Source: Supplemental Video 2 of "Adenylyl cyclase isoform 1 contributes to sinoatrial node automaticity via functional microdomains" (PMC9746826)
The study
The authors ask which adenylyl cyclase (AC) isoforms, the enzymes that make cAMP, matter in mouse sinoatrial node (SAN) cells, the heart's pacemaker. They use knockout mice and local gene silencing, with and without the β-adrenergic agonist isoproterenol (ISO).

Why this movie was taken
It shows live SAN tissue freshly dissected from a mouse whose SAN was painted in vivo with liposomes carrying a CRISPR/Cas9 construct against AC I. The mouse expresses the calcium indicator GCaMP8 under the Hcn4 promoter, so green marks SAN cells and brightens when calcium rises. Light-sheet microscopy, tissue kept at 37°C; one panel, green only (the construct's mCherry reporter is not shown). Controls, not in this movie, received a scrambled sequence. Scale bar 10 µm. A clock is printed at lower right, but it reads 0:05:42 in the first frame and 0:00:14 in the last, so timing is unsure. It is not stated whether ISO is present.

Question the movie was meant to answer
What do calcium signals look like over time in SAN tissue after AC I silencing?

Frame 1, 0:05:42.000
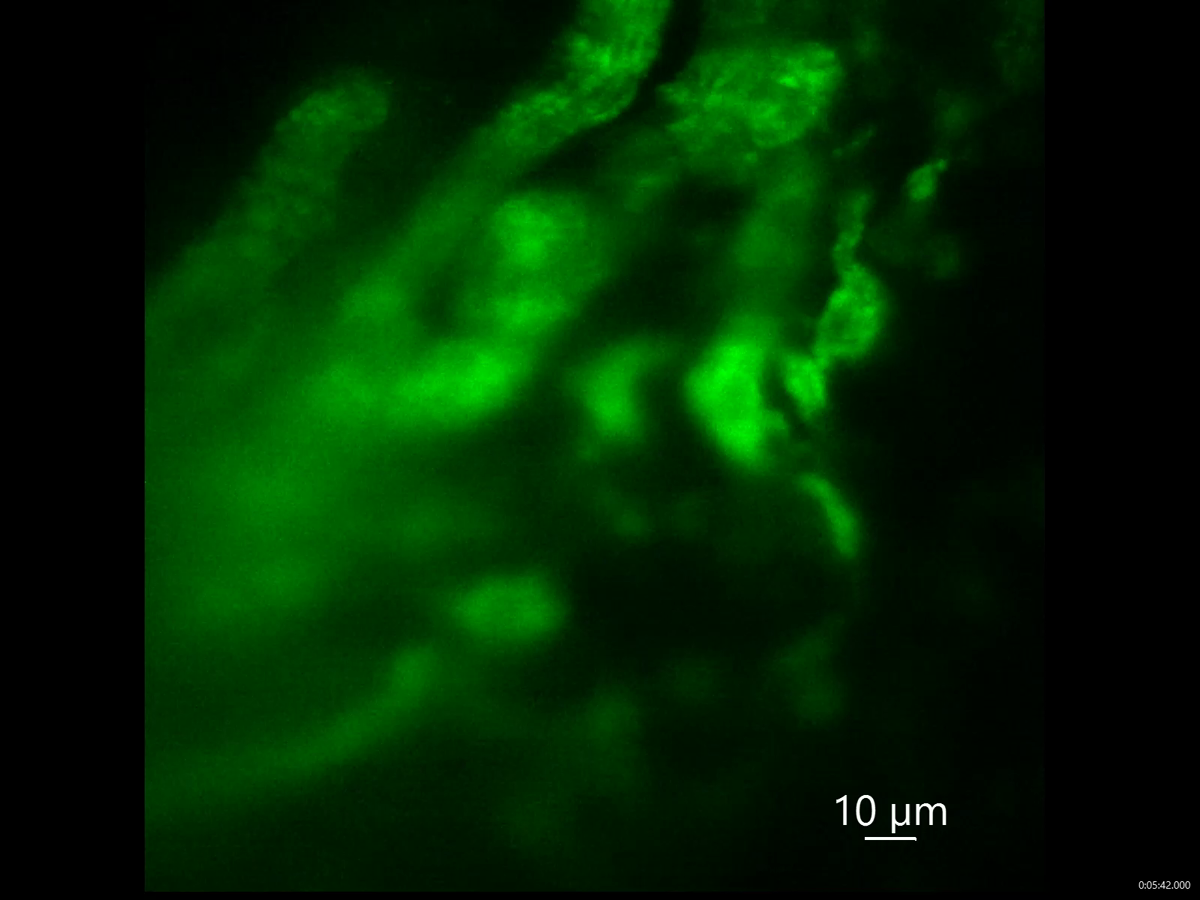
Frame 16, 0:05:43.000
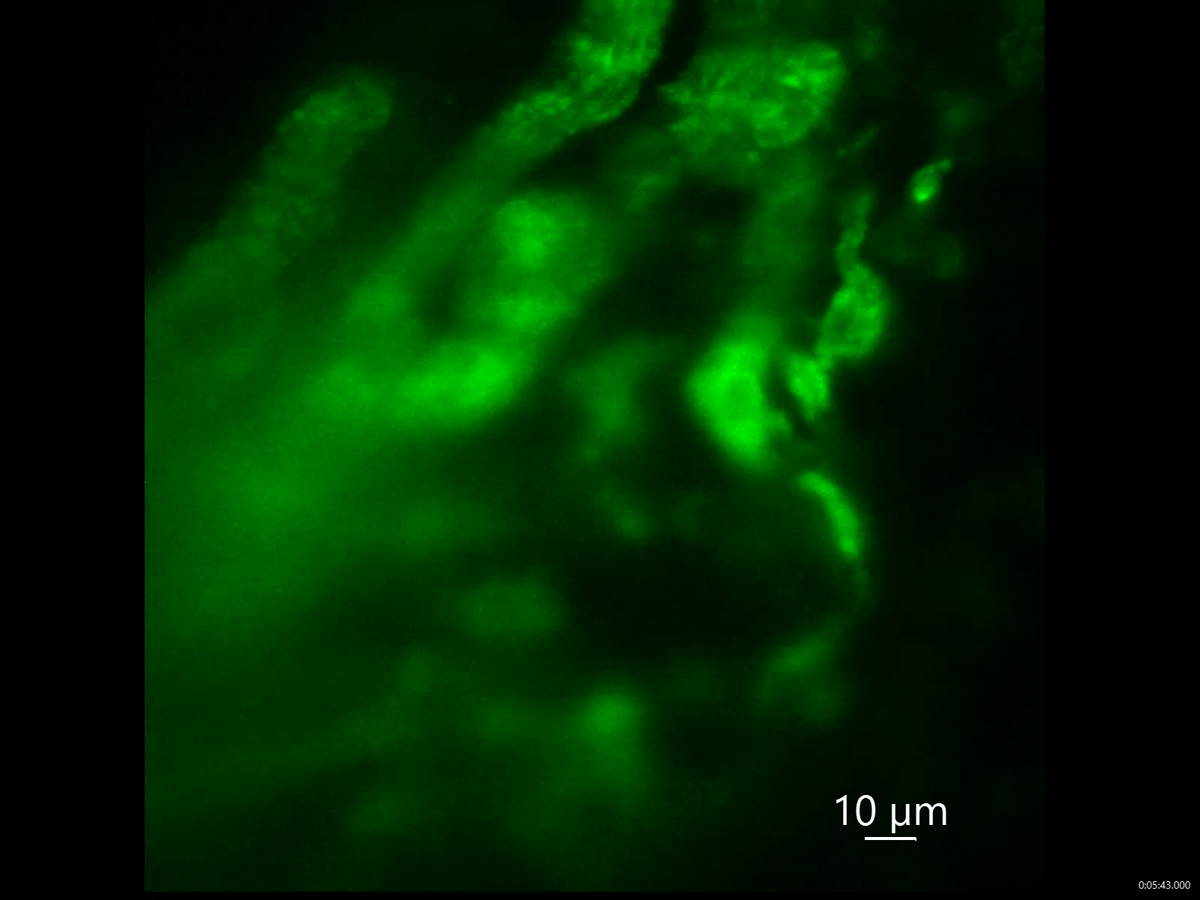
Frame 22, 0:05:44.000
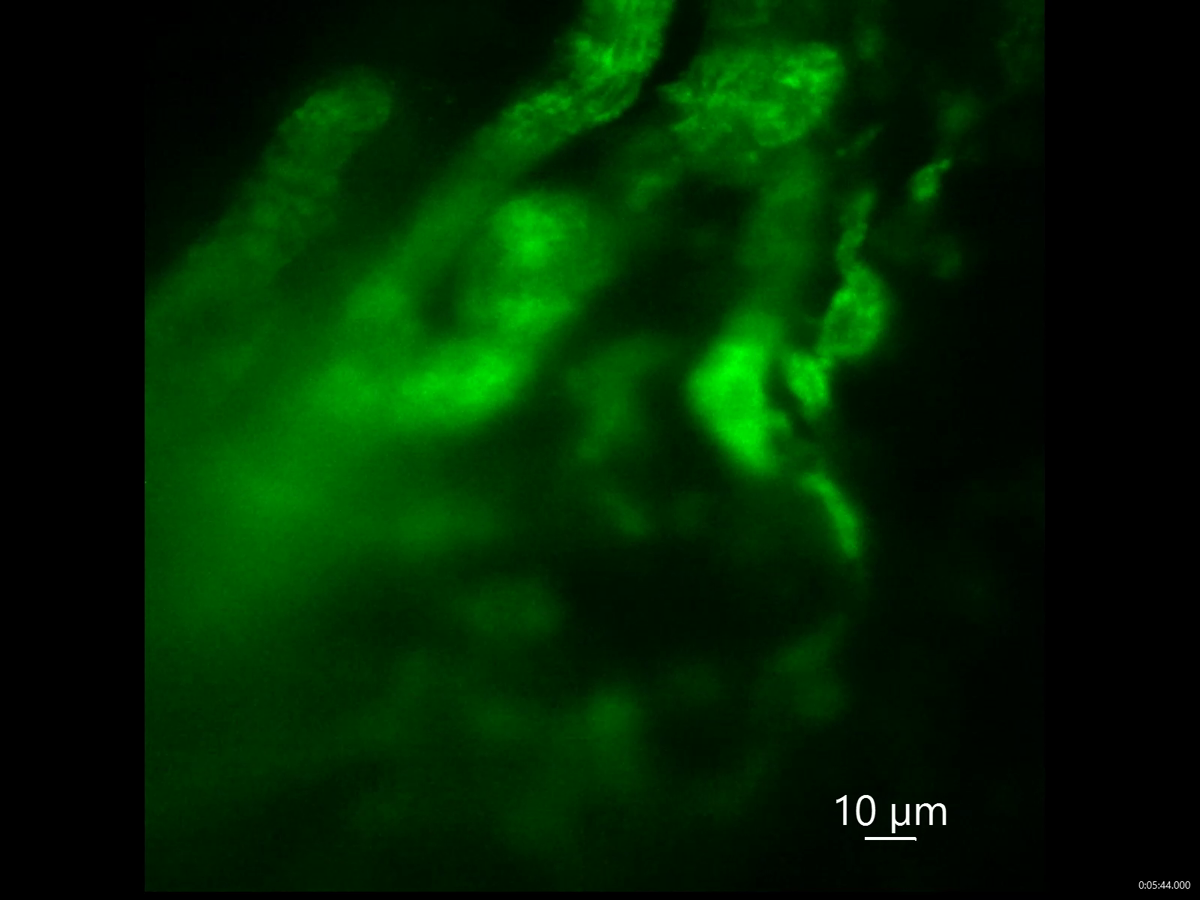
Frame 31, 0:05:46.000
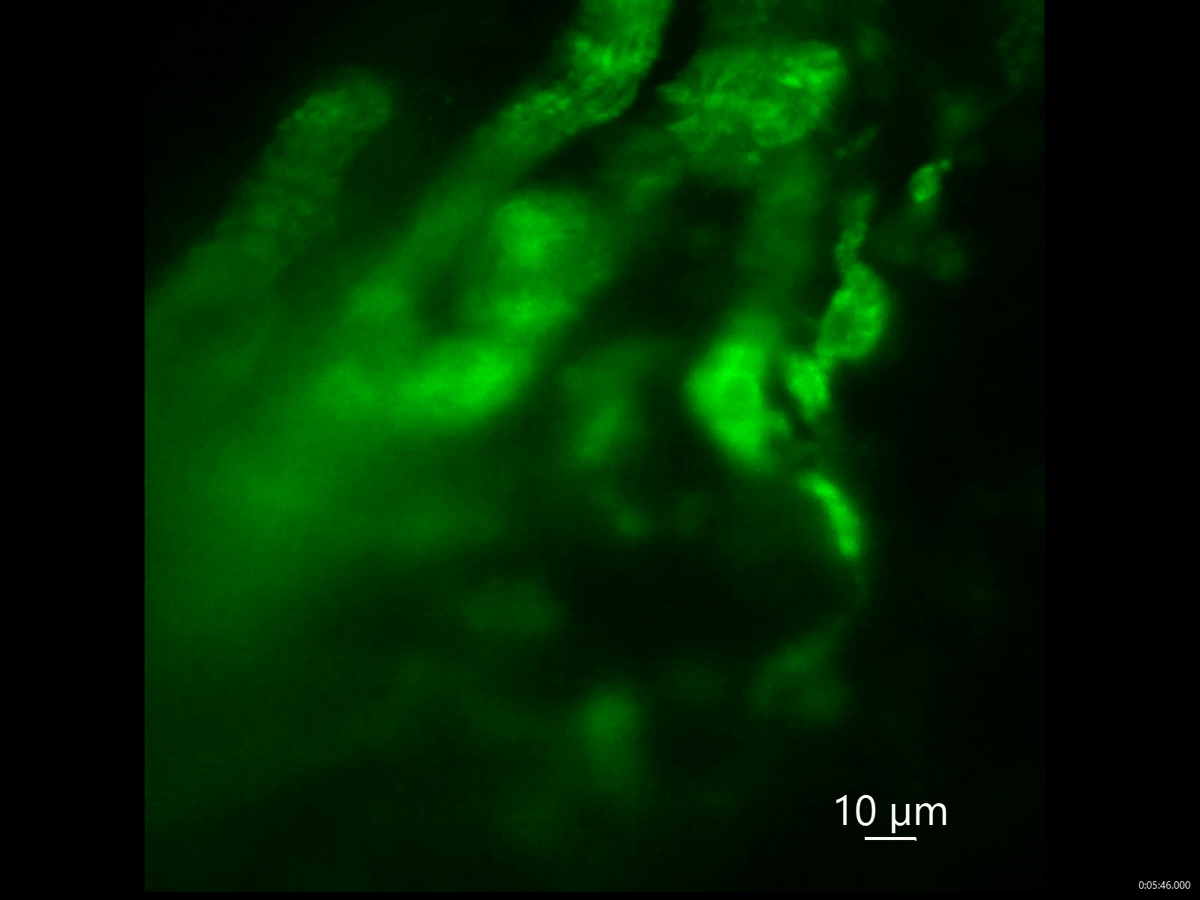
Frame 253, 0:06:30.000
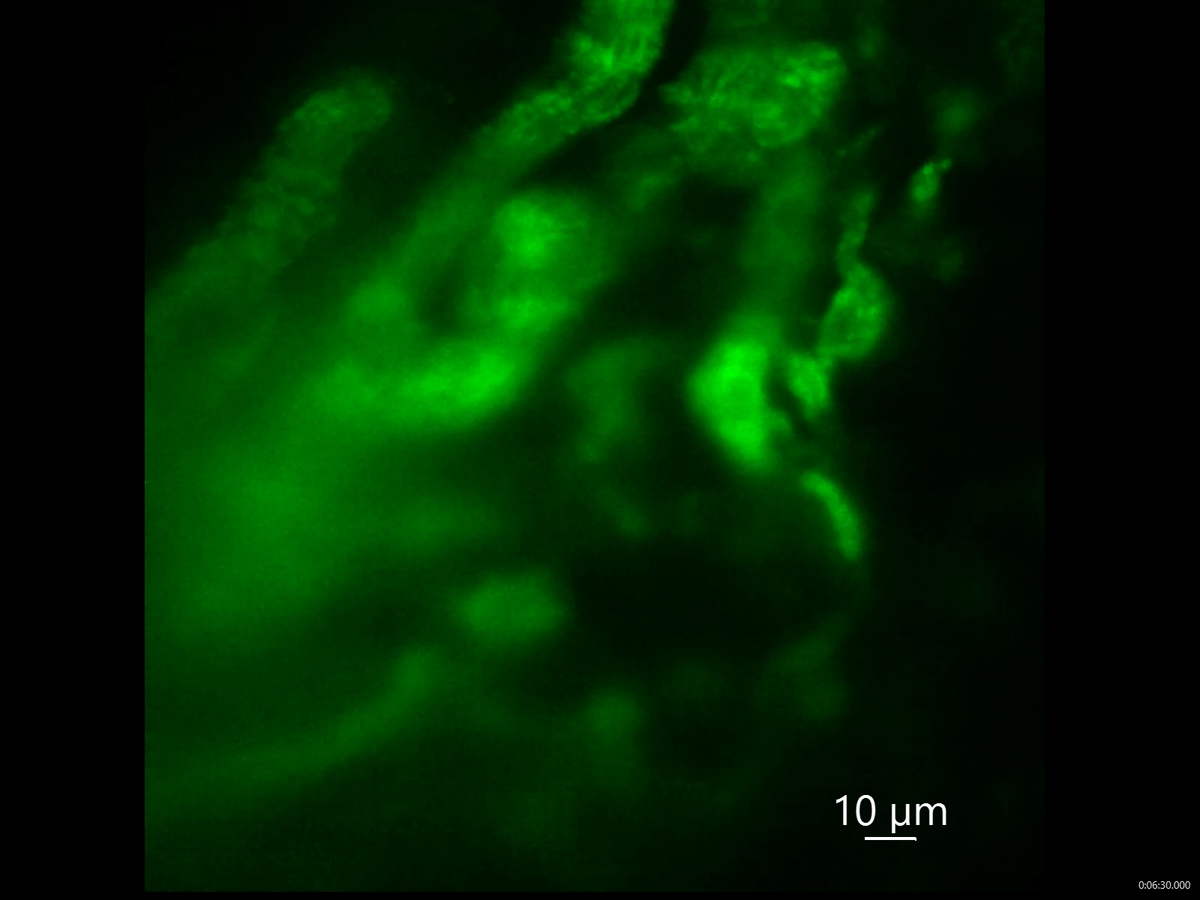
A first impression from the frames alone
Two precise but different rhythms in neighbouring cells that simple 2:1 or 3:2 block cannot produce, even with aliasing. Seen: the pair repeats every 5.96 images and the lower-edge group every 3.65, with drifting relative phase. Inference: these are 0.168 and 0.274 cycles per image. Halving, or taking one or two thirds of, any true frequency that aliases to 0.274 does not give 0.168. The nearest simple relation, 5:3, predicts about 3.58 images, or roughly 1.5 extra group cycles over the 258-image stretch. If the periods are accurate, this favours independent drives or irregular conduction over fixed-ratio exit block. One group also moves, so it may partly report contraction of a separately driven region.

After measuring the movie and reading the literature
Two separate heartbeats in one pacemaker tissue patch
In one light-sheet field of excised mouse sinoatrial node, two neighbouring groups of cells kept steady but unrelated calcium rhythms while the surrounding tissue twitched mostly to a third, so this patch did not share one beat; whether the gene silencing caused this cannot be told from the movie.

What this movie cannot tell comes first. It is one field of one AC I-silenced node, with no control movie, no usable time scale and no contraction or gap-junction blocker. Cause and mechanism are untested.

A sinoatrial node is expected to share one beat because its cells entrain one another. In this field two groups do not. After removing repeated frames, 258 consecutive images remain. The oval cell and its strand fire together every 5.958 images; the lower body and two edge processes fire together every 3.654. Both frequencies are known to about 0.0001 cycles per image and persist throughout. Across 43 oval onsets, the body may be anywhere in its cycle. The territories are separate and filled. These are 5 of 12 measured regions; another follows the group weakly, three carry a weak third rhythm, and three follow none clearly.

The first reader's arithmetic is right. Allowing for undersampling, no ratio with a denominator below 8 connects the groups, so simple 2:1, 3:2 or 5:3 block is excluded. Eighths such as 13:8 fit, but by then allowed ratios cover about nine-tenths of the band, so this says nothing either way. Skipped beats of the 3.65-image rhythm cannot yield oval intervals of 5.4-6.4 images, and a steady hidden driver slower than about 0.9 image per beat should have shown itself. A faster hidden driver with irregular block remains possible.

The suspicion that the faster group reports contraction is mostly wrong. Vertical motion, in five of five textured boxes, follows a third rhythm of 4.29 images. Yet horizontal motion holds a weak component (about 6%) at the group's frequency, against 75-80% of the group's own signal. The group may cause some motion; motion is unlikely to create the group signal. Whether the third rhythm is independent is not settled.

Weak mutual influence is also open: oval timing against body phase gave p=0.006-0.03, the edge processes gave nothing, and only modulation near 0.3 image was detectable.

The body is sampled under four times per beat, so a fixed waveform alone predicts 44% of its peak-height variation (7% for the oval). Amplitude changes in similarly sampled traces need caution.

The paper shows this field in Figure 3E, where the groups brighten in different stills, and reports irregular, slowed signals; I found no separate rhythms described there or in Figure S7. Unequal local rates are already known in unsilenced nodes and stated in a review of earlier imaging. What remains new is a careful measurement in one silenced field.

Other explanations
1. Fixed low-order exit block of one beat, even aliased: about 0.03; every denominator below 8 failed.
2. Irregular or high-order block from a hidden faster driver: about 0.15. For: ratios in eighths fit. Against: block of the visible 3.65 rhythm gives 3.65 or 7.3, while oval intervals are 5.4-6.4; a steady driver with period 0.9 image or more should give event concentration of at least 0.59, but the shared scan found no base frequency strong in both (best about 0.3 in the weaker). Drivers shorter than about 0.7 image are untestable.
3. Motion or focus artefact: about 0.04. For: horizontal motion has a weak line at the group frequency. Against: it is 6% of that motion, versus 75-80% of the group signal; the territory is filled, not edge-like, and the body rises from about 50 to over 100 grey levels. More likely the group causes a little motion (inference).
4. Repeated frames or playback: under 0.02.
5. Both rhythms real but aliased from faster beats: about 0.2, compatible with separate drives. Against: forward-running sharp rise and slow decay, phase wander only 0.02-0.03 cycle.
6. Injury or disconnection by dissection and agarose: about 0.4 as a cause of the separation; untested.

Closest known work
NEAREST OPENED: PMC13037587 (passages), intact mouse SA node with blebbistatin: superior cells about 4 Hz, inferior myocytes about 2.6 Hz, others about 0.6 Hz. Same: unequal local rates in intact node. Differs: ATP sensor, unsilenced nodes, no pairwise phase test in the passages read.
PMC9780451 (passages): states that SAN imaging (Bychkov 2020) found communities with different firing patterns and 'many cells generating APs of different rates and rhythms'. Same kind of finding; no AC I silencing.
PMC10150214 (opened): HCN4-GCaMP8 SAN, regional phase shifts within each impulse; there regions share the beat.
PMC8259512 (passages): isolated superior 4.04 Hz and inferior 1.44 Hz cells.
PMC7641277 (passages): mutual entrainment; cAMP-insensitive HCN4 mice with sinus dysrhythmia.
PMC9665107 (Bychkov 2020): not openable. PMC9750028, PMC13337363: abstracts only, on SAN synchronisation and its loss.
LEFT AS NEW: only the measurement, in one AC I-silenced field, of two stable rhythms without low-order locking.

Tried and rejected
Near-copy frames as cause: dropped, rhythms remain.
My first statement that motion follows only the third rhythm: withdrawn, because horizontal motion carries a weak line at the group frequency.
My first claim of three independent clocks: narrowed to two; the third is weak (11-29%) and its relation to the others is untested.
Light spill: 2-7% of the oval signal in group traces.
Shared base beat in both event series: no strong candidate; short-period drivers are beyond the timing resolution.
Interval-phase coupling: mixed and inconclusive; the body-versus-edge-process control was degenerate.
Narrow-band locking values separate different frequencies almost by construction, so they add little beyond the frequency difference.
0:00-0:14 segment: phases (0.84, 0.80) fit a looped recording with one-image offset (0.83, 0.73) better than continuous time (0.71, 0.19), but not a loop with no offset (0, 0); suggestive only.
Conversion to seconds: not possible.

